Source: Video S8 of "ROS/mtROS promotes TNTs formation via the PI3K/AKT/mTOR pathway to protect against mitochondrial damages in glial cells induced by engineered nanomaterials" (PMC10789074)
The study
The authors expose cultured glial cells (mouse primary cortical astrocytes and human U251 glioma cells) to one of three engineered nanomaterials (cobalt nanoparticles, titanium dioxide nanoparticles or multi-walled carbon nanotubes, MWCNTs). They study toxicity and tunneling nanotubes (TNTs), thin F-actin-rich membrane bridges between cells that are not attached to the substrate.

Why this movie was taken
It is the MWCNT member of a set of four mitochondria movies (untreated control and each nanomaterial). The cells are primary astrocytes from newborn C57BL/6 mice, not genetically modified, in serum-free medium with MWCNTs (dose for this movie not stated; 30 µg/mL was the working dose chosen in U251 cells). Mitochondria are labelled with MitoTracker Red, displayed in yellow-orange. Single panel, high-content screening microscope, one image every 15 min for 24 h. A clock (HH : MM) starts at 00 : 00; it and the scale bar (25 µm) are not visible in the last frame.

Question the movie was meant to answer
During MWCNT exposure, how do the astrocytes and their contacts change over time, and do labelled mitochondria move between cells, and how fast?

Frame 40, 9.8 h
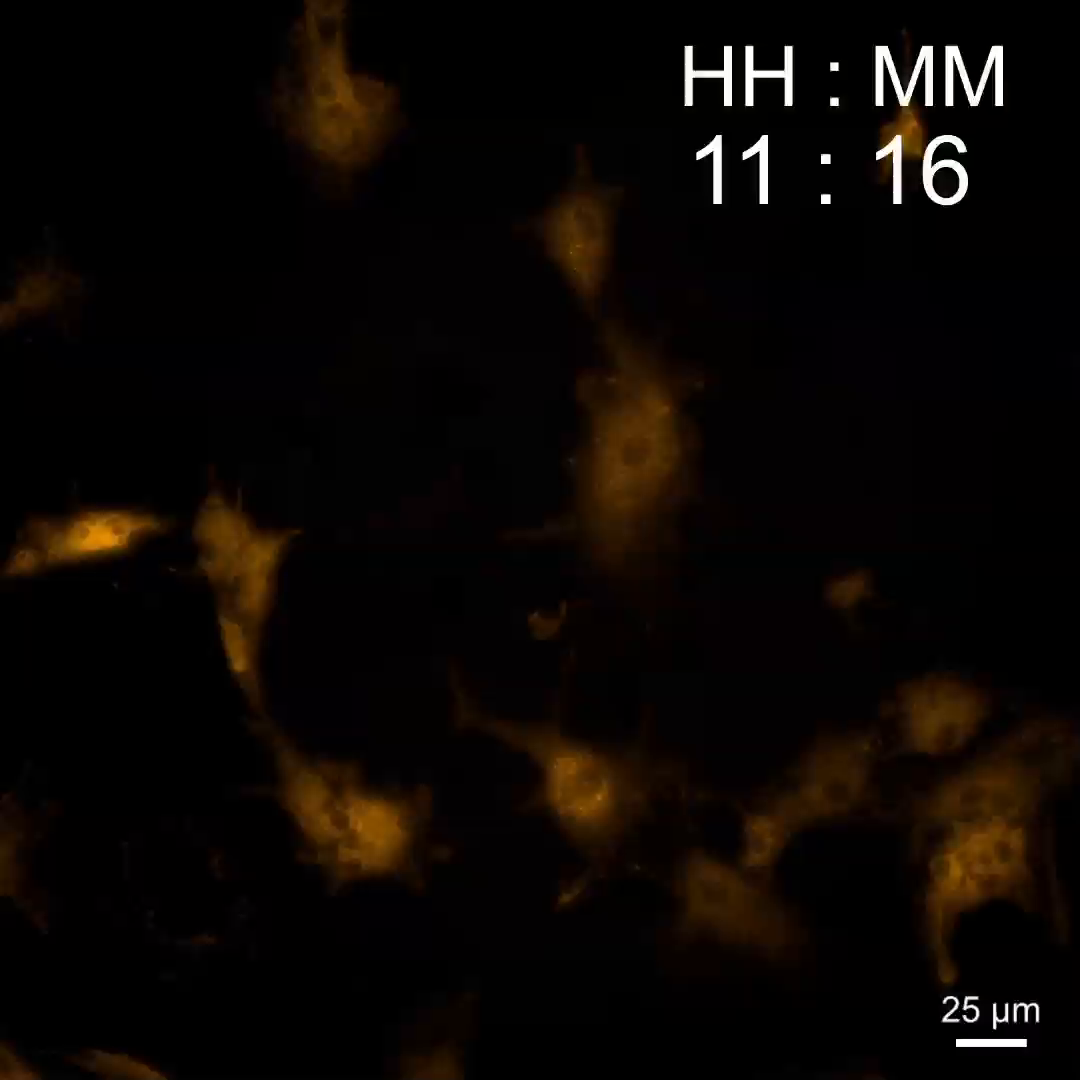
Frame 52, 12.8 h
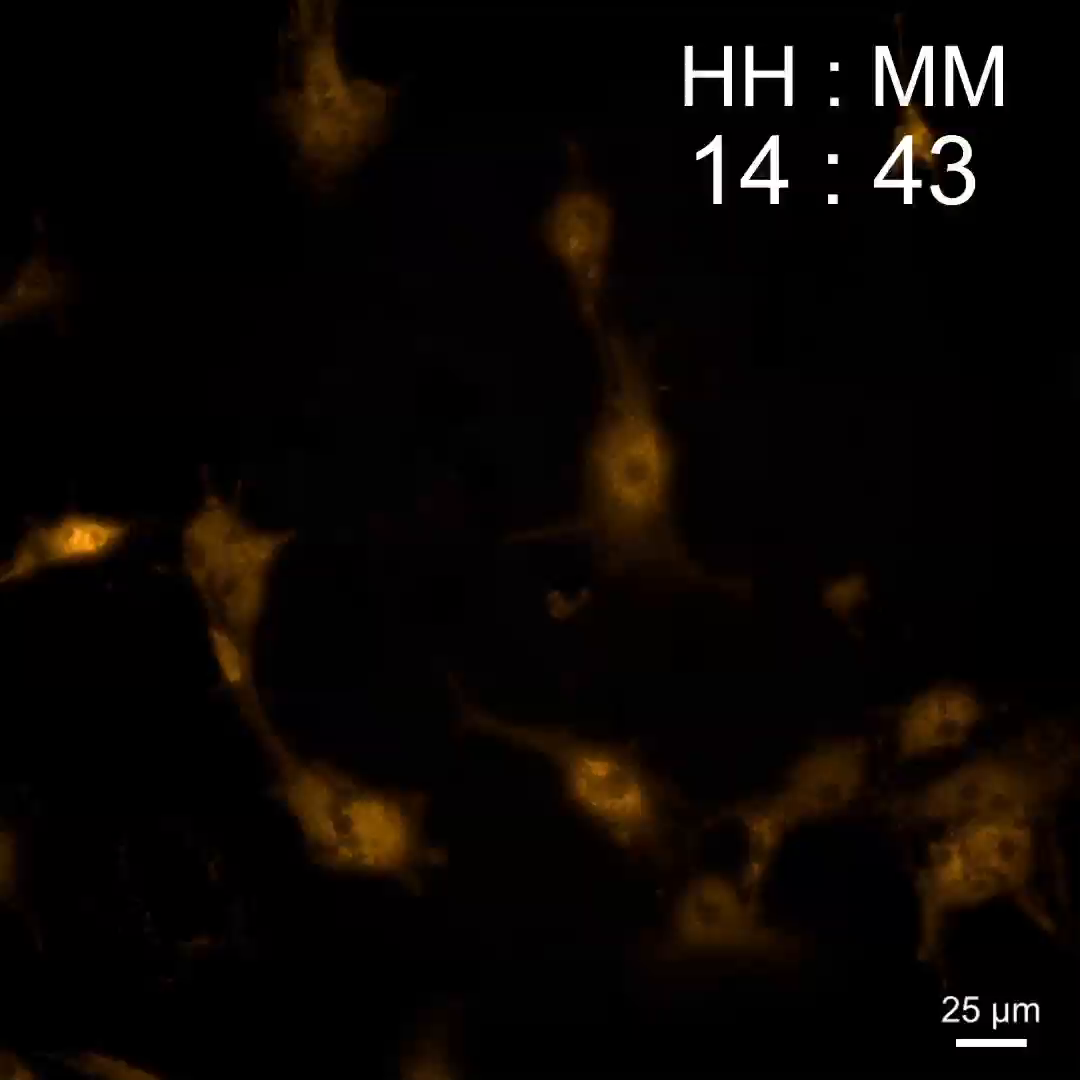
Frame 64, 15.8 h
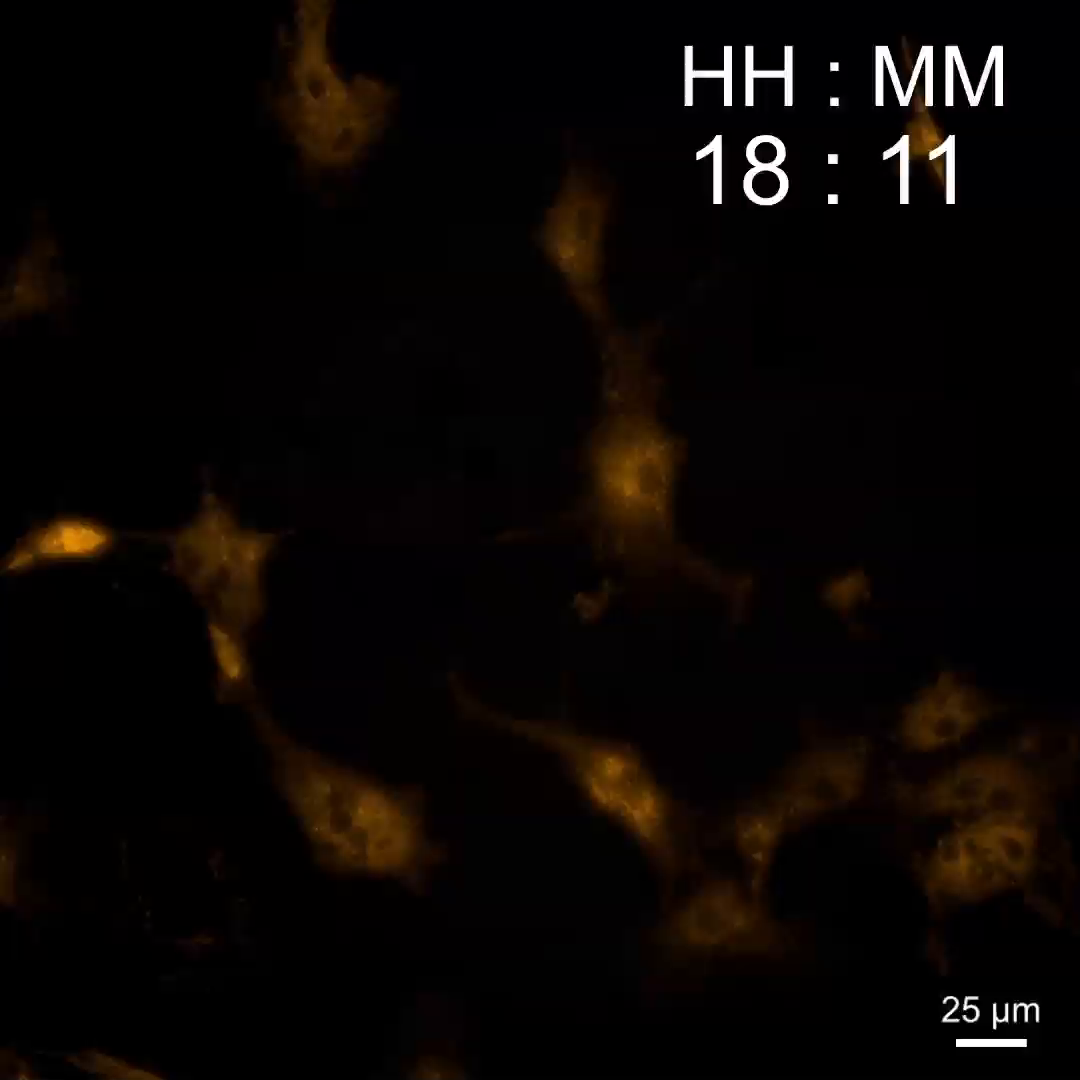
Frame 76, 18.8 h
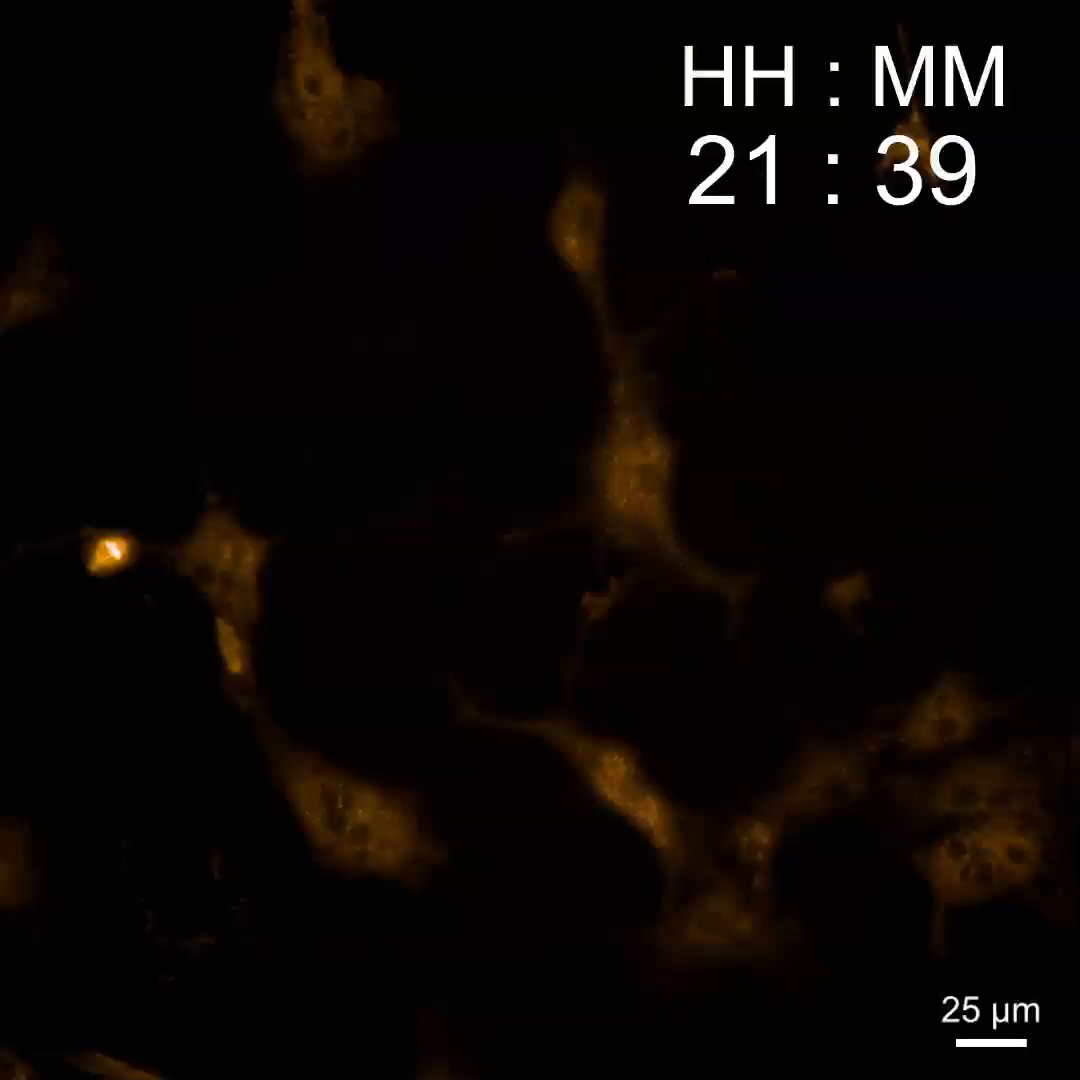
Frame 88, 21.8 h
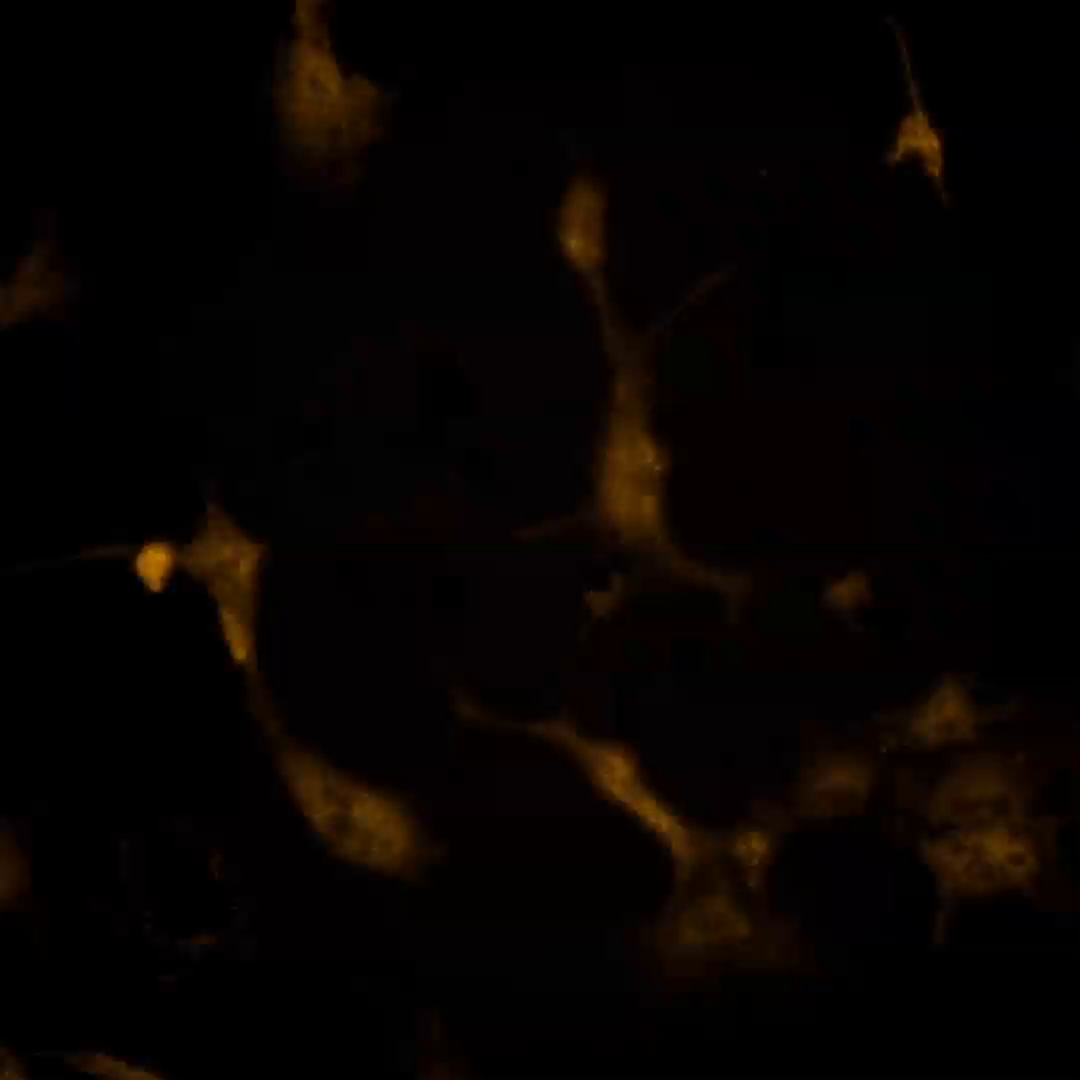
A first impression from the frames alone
Two tips point at each other along one line across an apparently empty gap. The central astrocyte's left arm grows out by about frames 31-36. By about frame 36 the right-hand cell of the upper pair shows a sharp corner on the side facing it. Arm and corner lie on nearly the same straight line, tens of micrometres apart, and the corner stays visible for many hours. The corner fades around frames 76-80, and the arm draws back from about frame 88. Paired tips that face each other and are lost one after the other are what a taut bridge would leave if it were too thin, or too poor in mitochondria, for this label. Guided growth along a residual membrane track is another possibility. Chance alignment and horizontal compression-block edges in the dark background are real alternatives. No continuous strand is established here.

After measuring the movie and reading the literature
Two cell tips face a remnant, not each other
One pair of astrocyte tips really does face each other across about 70 micrometres, but no strand between them can be seen, one tip is not aimed at the other, and the ground between them holds old cell membrane that the mitochondrial dye barely shows.

The first reader saw two cell tips facing each other over bare ground and asked whether an unseen taut bridge joined them. First the limits: this is one pair, the chance of such a pair was not measured, and whether the tips move together could not be settled. The correlation changes with threshold (steps -0.60 to +0.04), and both tips recede in frames 86-97.

The tips are real. The central astrocyte's left arm lengthens by about 14 µm around frames 28-34; the upper-pair cell makes a sharp corner at frames 33-35; they face across about 69 µm for many hours.

Three parts of the description fail. In 5 of 5 time windows the arm's axis passes 13-27 µm below the corner. The losses are not in clear sequence. And the ground is not empty: the membrane-dye movie of the same field, in register within about a pixel, shows a beaded ring-shaped remnant in the left and middle of the gap, fixed to the substrate after about frame 35 and faint in MitoTracker only at the start.

No bridge is seen. Averaged mitochondrial frames are no brighter along the gap than along shifted lines, while the same search finds a known faint strand elsewhere; an earlier version had missed it. In the bead-free part, neither channel exceeds its nulls, though the late DiD test is weak because the arm itself is faint there. A bridge below the video's contrast cannot be excluded.

The best account is plain, at about 60%: both cells shrink, each has a protrusion, and they face by coincidence. The same cell grows another arm toward no visible cell, and the untreated control has at least two lone arms and one pair of neighbouring tips, so nothing here points to carbon nanotubes. Cause was not tested. Guidance by the remnant stays possible: tracks and footprints guide whole cells elsewhere, and the arm stops about 8 µm from a residue spot, but no contact is seen.

The source passages read do not discuss the pair; Fig. 3 shows field, remnant and arm but boxes other cells. TNTs made by outgrowth or by cells parting are known and are continuous; no such link is seen here.

The useful lesson is a caution: ground that looks empty in a mitochondria-only movie may hold membrane. Uncompressed membrane-dye data and counts of arm direction against remnants would decide whether guidance occurs.

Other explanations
1. GUIDANCE BY THE REMNANT (about 25%). FOR: substrate-fixed DiD residue lies in the gap (1 of 1 field), moving at most 3 px after frame 35; the arm grows about 14 µm toward that side and stops about 8 µm from a residue spot. Membrane tracks and footprints guide whole cells elsewhere. AGAINST: no contact between arm and residue is seen; the arm's axis runs below most of the remnant; the corner is not seen to follow it; n=1 arm. Its cause-and-effect test (many arms against many remnants) cannot be run on these files.

2. TAUT THIN BRIDGE, unseen (about 10%). FOR: pointed tips, late joint recession, negative step correlations at some thresholds. AGAINST: no strand above nulls in either channel, arm not aimed at the corner, and recession takes about 2-3 h rather than a snap. A bridge below codec contrast is not excluded; injected-strand sensitivity (0.5 grey levels) was added after decoding and is optimistic. Laser cutting, F-actin label and raw data are unavailable.

3. ARTEFACT (about 5% for the tips). The background steps at y about 543-550, beside a 16-px block edge at y=544, so any faint horizontal line there should be distrusted. The tips last over 50 frames and the arm shows in DiD early, so they are not blocks. Large drift is in about the first five frames only.

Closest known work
NEAREST OPENED: PMC10431708 (passages): fibroblasts leave substrate-anchored membrane tracks, stable for days, that cancer cells adhere to and follow. Same: fixed membrane residue near cells. Differs: whole-cell migration, other cells, guidance tested. Left as new: only a possible astrocyte arm growing toward residue, unproven, n=1.
PMC8257581 (passages): cells leave long-lived footprints, including fibronectin and laminin, that direct later paths. Differs: micropatterned migration, no arms.
PMC13237313 (passages): review of TNTs by protrusion or by dislodgement, and double filopodial bridges. Differs: continuous connections, not seen here.
PMC10711657 (passages): outgrowth-driven TNTs; scored links had to be continuous. This pair would not qualify.
PMC10789074 (source, passages): same field, dislodgement TNTs; not this pair.
PMC4683728 (abstract opening only): MWCNT coatings change astrocyte shape and contacts; not opened.

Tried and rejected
Strand: first search missed the known faint strand, the wider search found it, and a bead-free repeat agreed. Tip coupling: my first r of 0.02 did not survive other thresholds, so 'uncorrelated' is withdrawn; the test is inconclusive. Strict collinearity: rejected from the arm; the corner's own slope (-0.09 to -0.89) is unstable and unused. An earlier estimate by eye that the arm stopped 10-15 µm from residue is replaced by about 8 µm; nearer DiD pixels at low threshold lie at x at or beyond 500 on the arm's own line and are taken as the arm. Tips of other cells as controls for the late recession jumped with threshold and are unused.

